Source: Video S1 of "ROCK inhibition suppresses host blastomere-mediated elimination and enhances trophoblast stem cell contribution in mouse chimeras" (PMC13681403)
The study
The authors inject cultured mouse stem cells (embryonic, primitive endoderm or trophoblast stem cells) into 8-cell mouse embryos, follow what becomes of the donor cells, and test drugs acting on signalling, cell survival and the cytoskeleton.

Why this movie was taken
It follows donor trophoblast stem cells (TSCs) among the host cells (blastomeres) soon after injection. No drug is mentioned for this movie. About 10-15 donor cells are injected per embryo. Green is GFP, carried by the donor TSCs; yellow is F-actin (colour as in the matching figure; probably the live dye SPY650-FastAct); grey appears to be transmitted light. Single panel, confocal (Zeiss LSM 880). The methods give one image every 40 s for live imaging; total duration is not stated and no clock is visible in the frames supplied. The dashed white circle was added by the authors; its meaning is not explained. The red scale bar has no stated length.

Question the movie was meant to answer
How do donor TSCs and host blastomeres behave towards each other over time, in position, shape and F-actin?

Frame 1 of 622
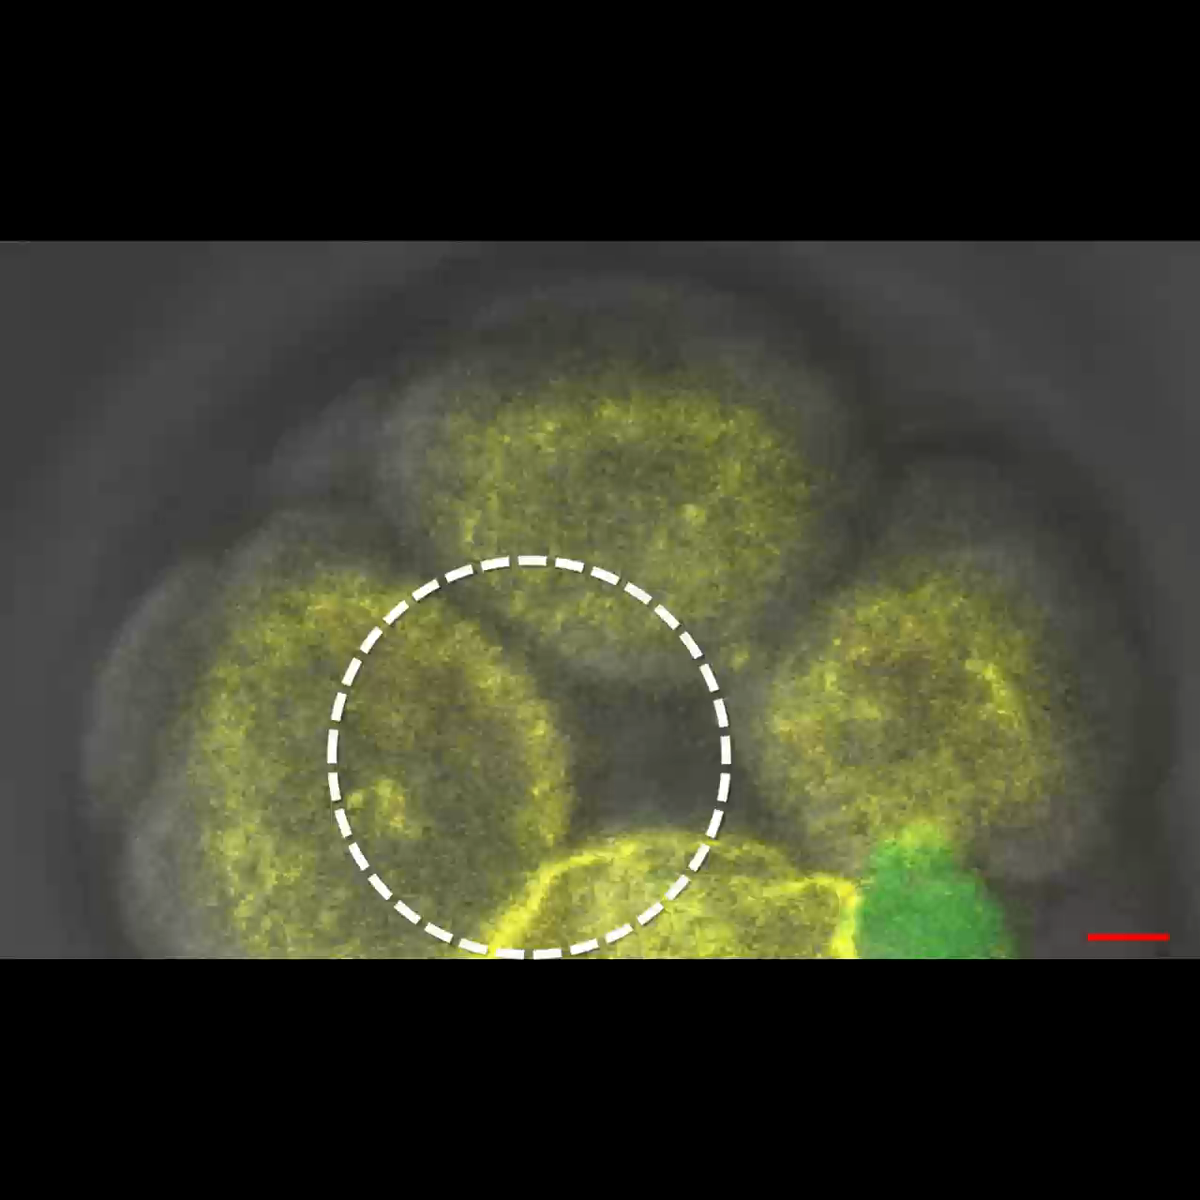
The host is a mouse embryo injected at the 8-cell stage, when its large blastomeres are about to compact. From other work, E-cadherin then draws neighbours together while contractile actomyosin tightens each cell's free surface, flattening the contacts and polarising the cells into outer and inner faces. Trophoblast stem cells come from a later lineage, the trophectoderm and its derivatives, which forms the embryo's outer epithelium and then placenta. The experiment therefore asks whether such cells can adhere to and lodge among younger blastomeres, or are excluded, and whether either cell type's actin cortex drives the result.

At the start, the hosts appear uncompacted: the blastomeres in this plane keep rounded outlines, meet little, and leave an open space between them, partly inside the authors' circle. Most show F-actin as diffuse, grainy signal with only patchy cortical enrichment, although this may partly reflect where the optical section cuts them. A GFP-negative cell, probably another blastomere, has a much sharper F-actin cortex. One GFP-positive donor, far smaller than a blastomere as far as the cropped view shows, sits against that cell and touches or nearly touches the neighbouring blastomere. A single frame cannot show whether it is adhering or merely resting there; the other injected donors are out of view.

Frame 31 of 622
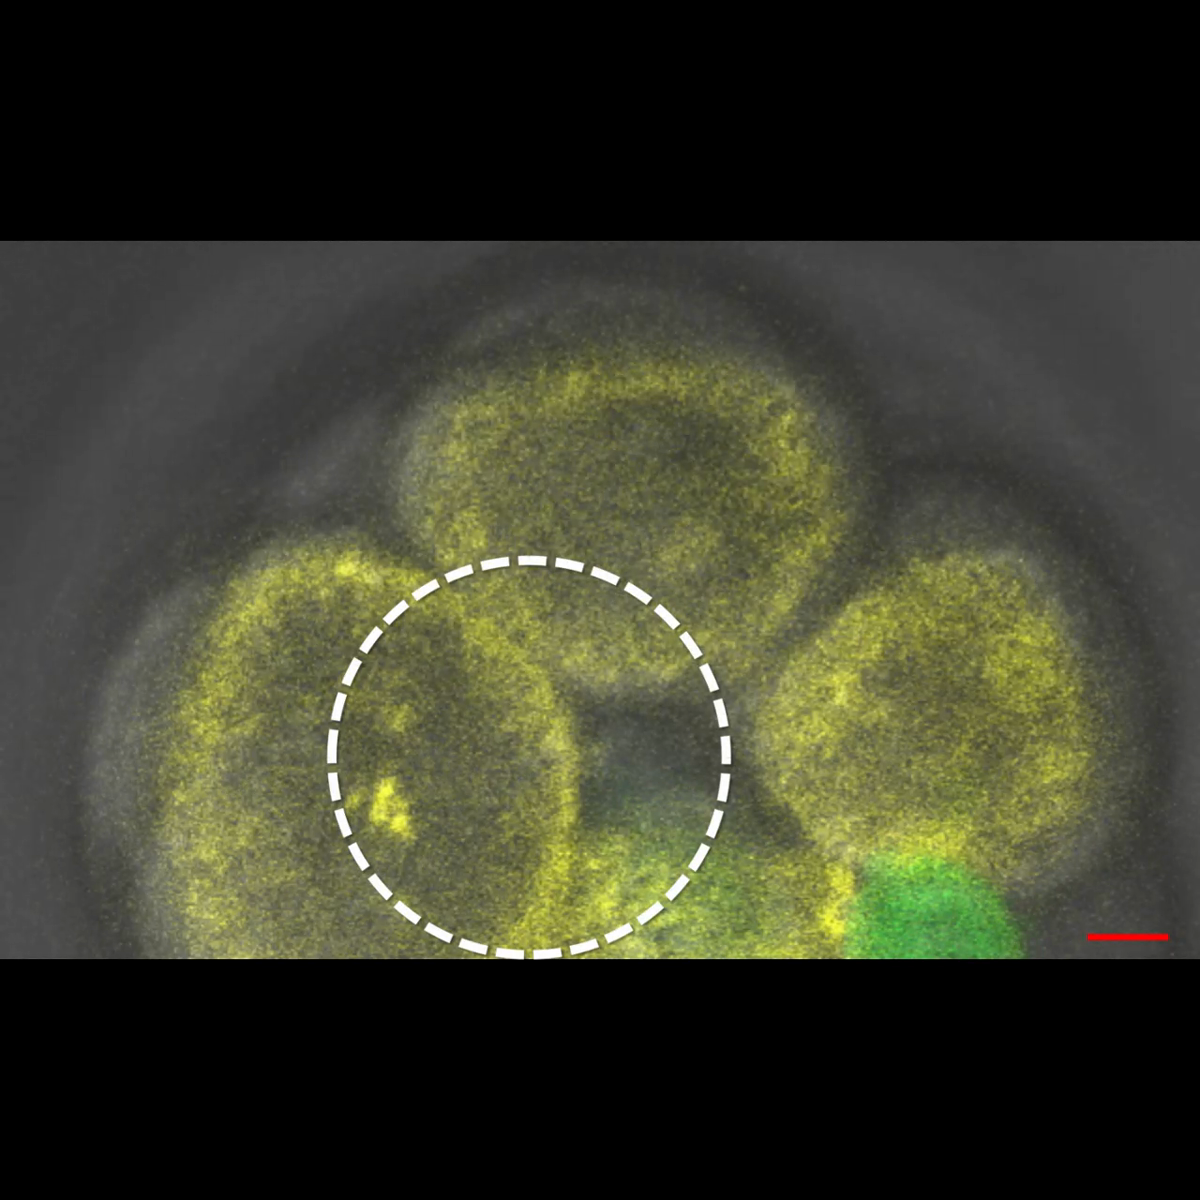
The hosts remain uncompacted: the blastomeres keep convex outlines and still surround an open central space, so adhesion and cortical tension have not yet visibly flattened them together. The donor TSC also holds its place, now showing a broader border against the neighbouring blastomere. Bright F-actin persists where it meets the GFP-negative cell, which fits a retained contact but does not prove adhesion.

The other differences arrive in one step, with little change before or after, and involve every cell at once. That suggests a different optical depth, or a jump between time points, more than coordinated actin remodelling. The sharp cortex noted earlier has given way to grainy F-actin, so it should not be read as a stable property of that cell, nor its loss as cortex disassembly. Weak GFP now overlaps this region and the edge of the central space, probably from donor cells just above or below the plane. Some TSCs may therefore already lie deeper between the blastomeres; movement there has not been shown.

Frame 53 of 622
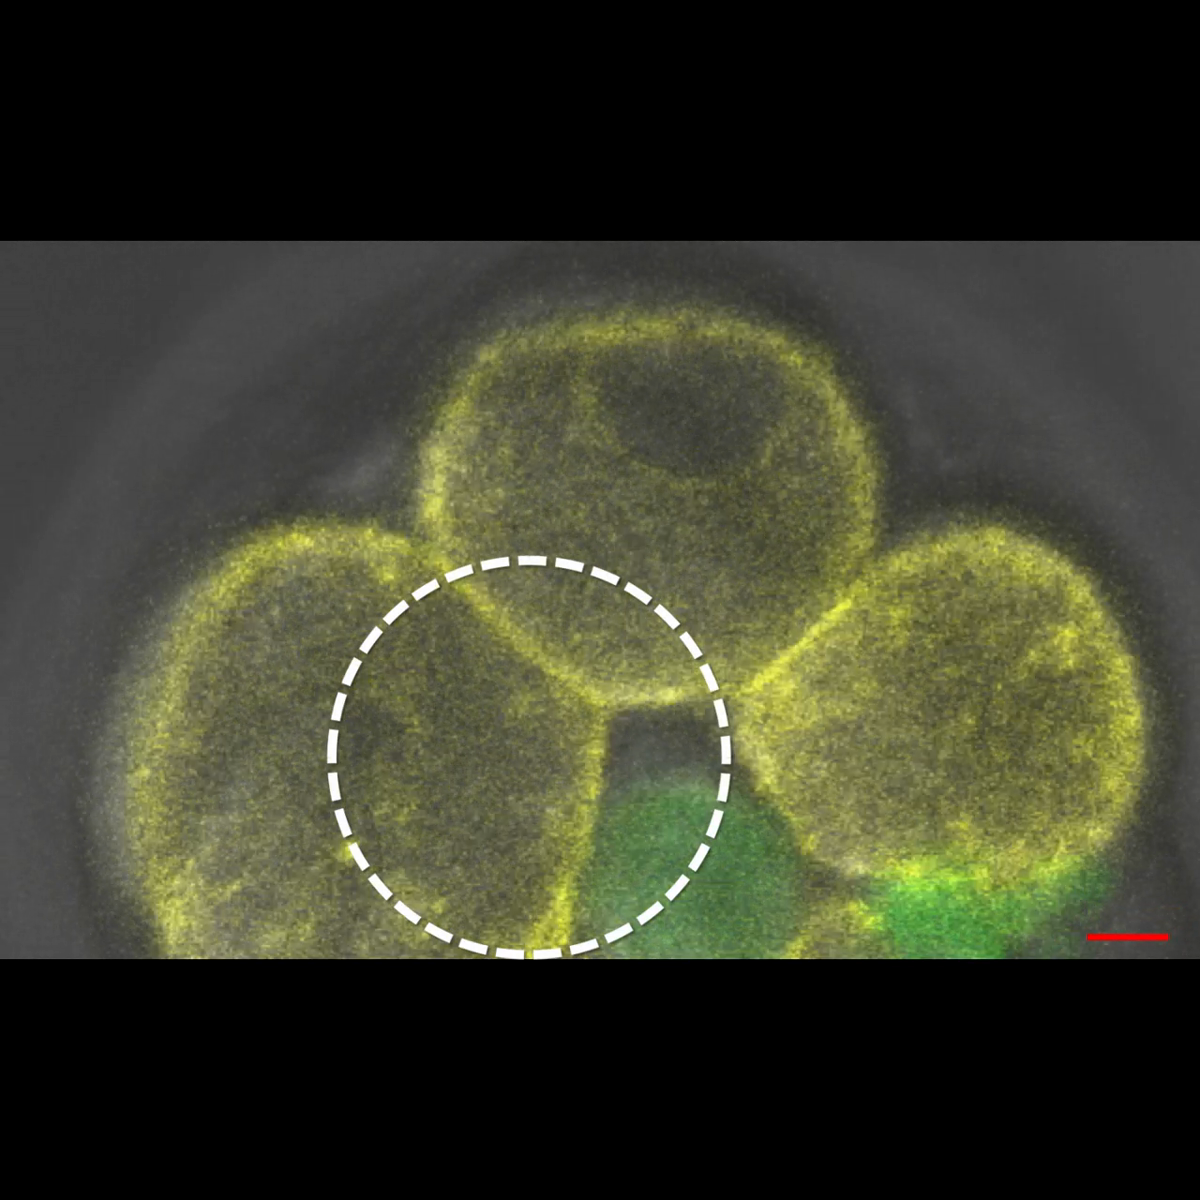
The blastomeres are already joined to one another at this level, along straight, flattened contacts: the middle cell meets both neighbours, and F-actin is sharp where it abuts the blastomere beside the donors. This corrects my earlier impression that the hosts meet little. Their free surfaces still bulge, with clefts between them, so compaction is at most partial.

These contacts probably did not form during the interval. All the cells change together in two abrupt steps, with stillness between. The blastomere profiles widen, their cortex sharpens and an F-actin-poor, nucleus-sized region opens in the middle cell, as expected if the optical section is moving toward the cells' midplanes.

The same shift supports my guess about hidden donors: the weak GFP resolves into a rounded TSC within the central space, bordered by blastomeres on both sides. Another GFP-positive region lies along the outer blastomere's underside, its flattened, irregular profile fitting close contact. Neither active entry nor spreading has been shown.

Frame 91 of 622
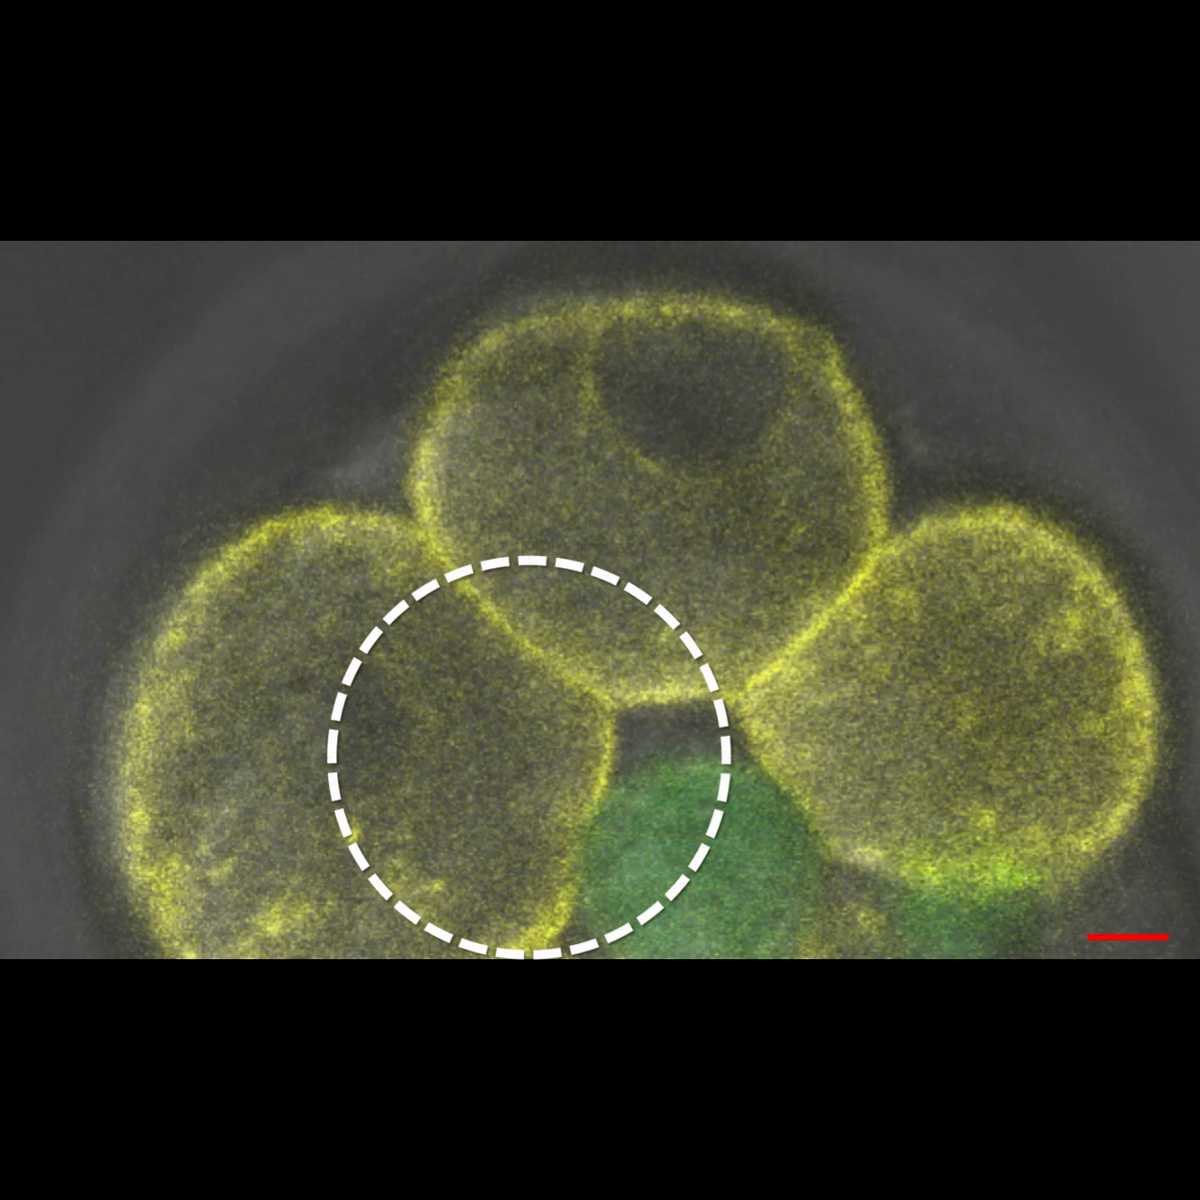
The central TSC sits in a pocket between blastomeres, and the host cell on one side follows its shape. That blastomere's inner border, nearly straight before, now curves inward around the donor, while the TSC stays round toward the small open gap, with no visible protrusion. A rounded TSC indenting its neighbour would suggest a stiff or tense donor surface, yet no sharp F-actin rim surrounds it as it does the hosts. This could mean a weaker cortex, or simply poorer labelling or oblique sectioning.

The change again comes as one step affecting every cell: the central TSC's profile widens, the middle blastomere's nucleus-sized region clears, and the outer TSC shrinks and dims. A deeper optical section explains this better than one donor entering while another withdraws. The images on either side look almost identical and may be held frames, so their stillness says little about cell motility. The blastomeres keep their clefts and bulging free surfaces, so compaction has not visibly advanced.

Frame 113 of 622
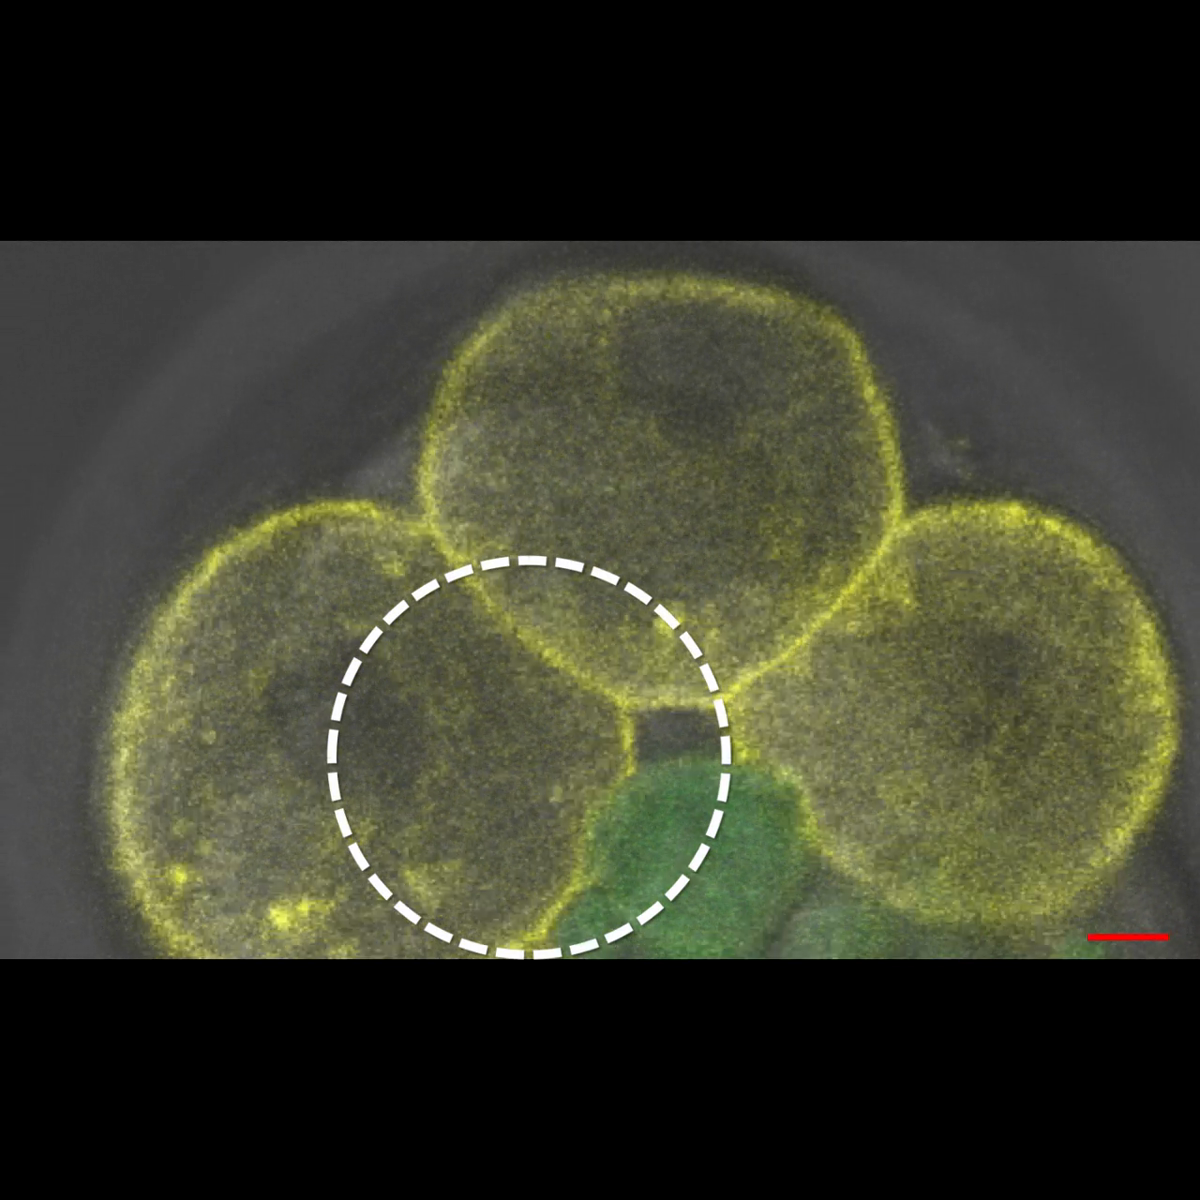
The central TSC is now cupped by blastomeres on both sides: the host border opposite the one described earlier also curves in around it. The donor's face toward the small gap looks flatter and squarer, so it may be deformable too, which weakens my suggestion that its surface is stiffer than its hosts'.

These shapes probably lie at a deeper level and need not have formed now. All the cells change in two steps: the middle blastomere's nucleus-sized region fades while a similar, fainter one emerges in the blastomere beside the donor, whose profile rounds out. The GFP under that blastomere nearly disappears, whereas the central TSC persists. If this is a focal shift, the outer donor lies mainly at the earlier level, while the central one spans several levels between the hosts. The blastomeres keep sharp F-actin along their contacts, and their clefts remain, so neither further compaction nor donor expulsion is evident.

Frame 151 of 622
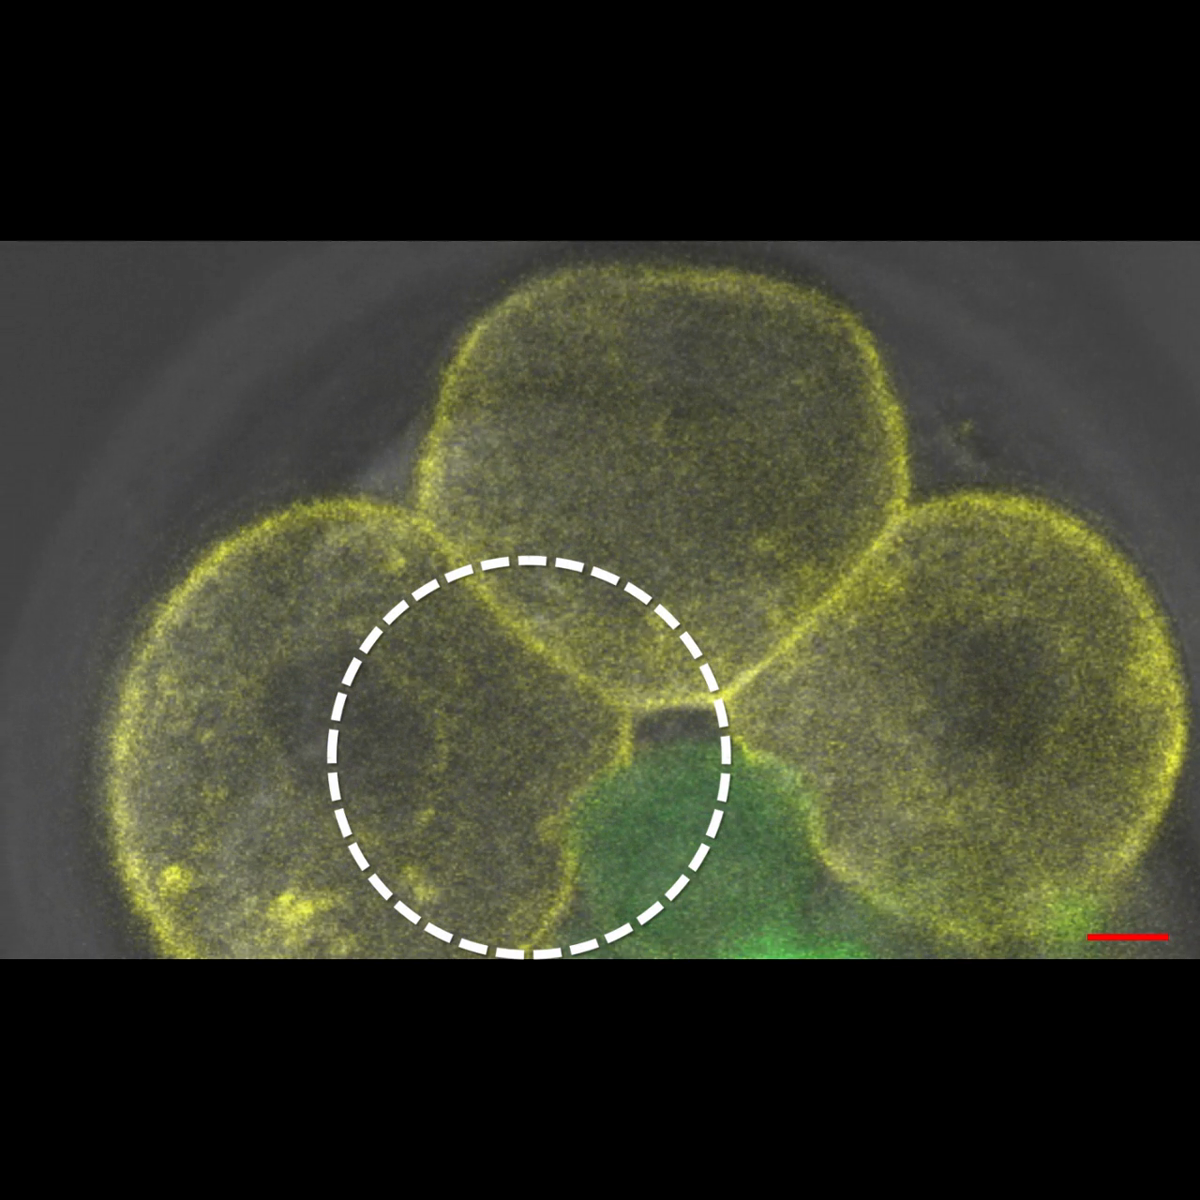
The central TSC remains lodged among its hosts and now fills more of the pocket, leaving only a thin slit between its broad, flattened face and the middle blastomere. The donor bulges further into one neighbour, whose border forms a deeper notch with a small F-actin-rich kink, while the other neighbour still curves around it. Such matched outlines suggest mutual deformation, though whether adhesion, confinement or donor contractility shapes them is unresolved.

All this arrives in one step, with near-identical images on either side. The nucleus-sized region clears further in the blastomere beside the donor as the middle cell's fades, so a depth shift or slight rolling remains likely; a jump between time points, with real donor expansion, is possible.

Brighter GFP appears below the central TSC and returns under that neighbouring blastomere, so my placing of the outer donor mainly at an earlier level was too simple: it, or other TSCs, also lies here. The host contacts and clefts persist without clear compaction.

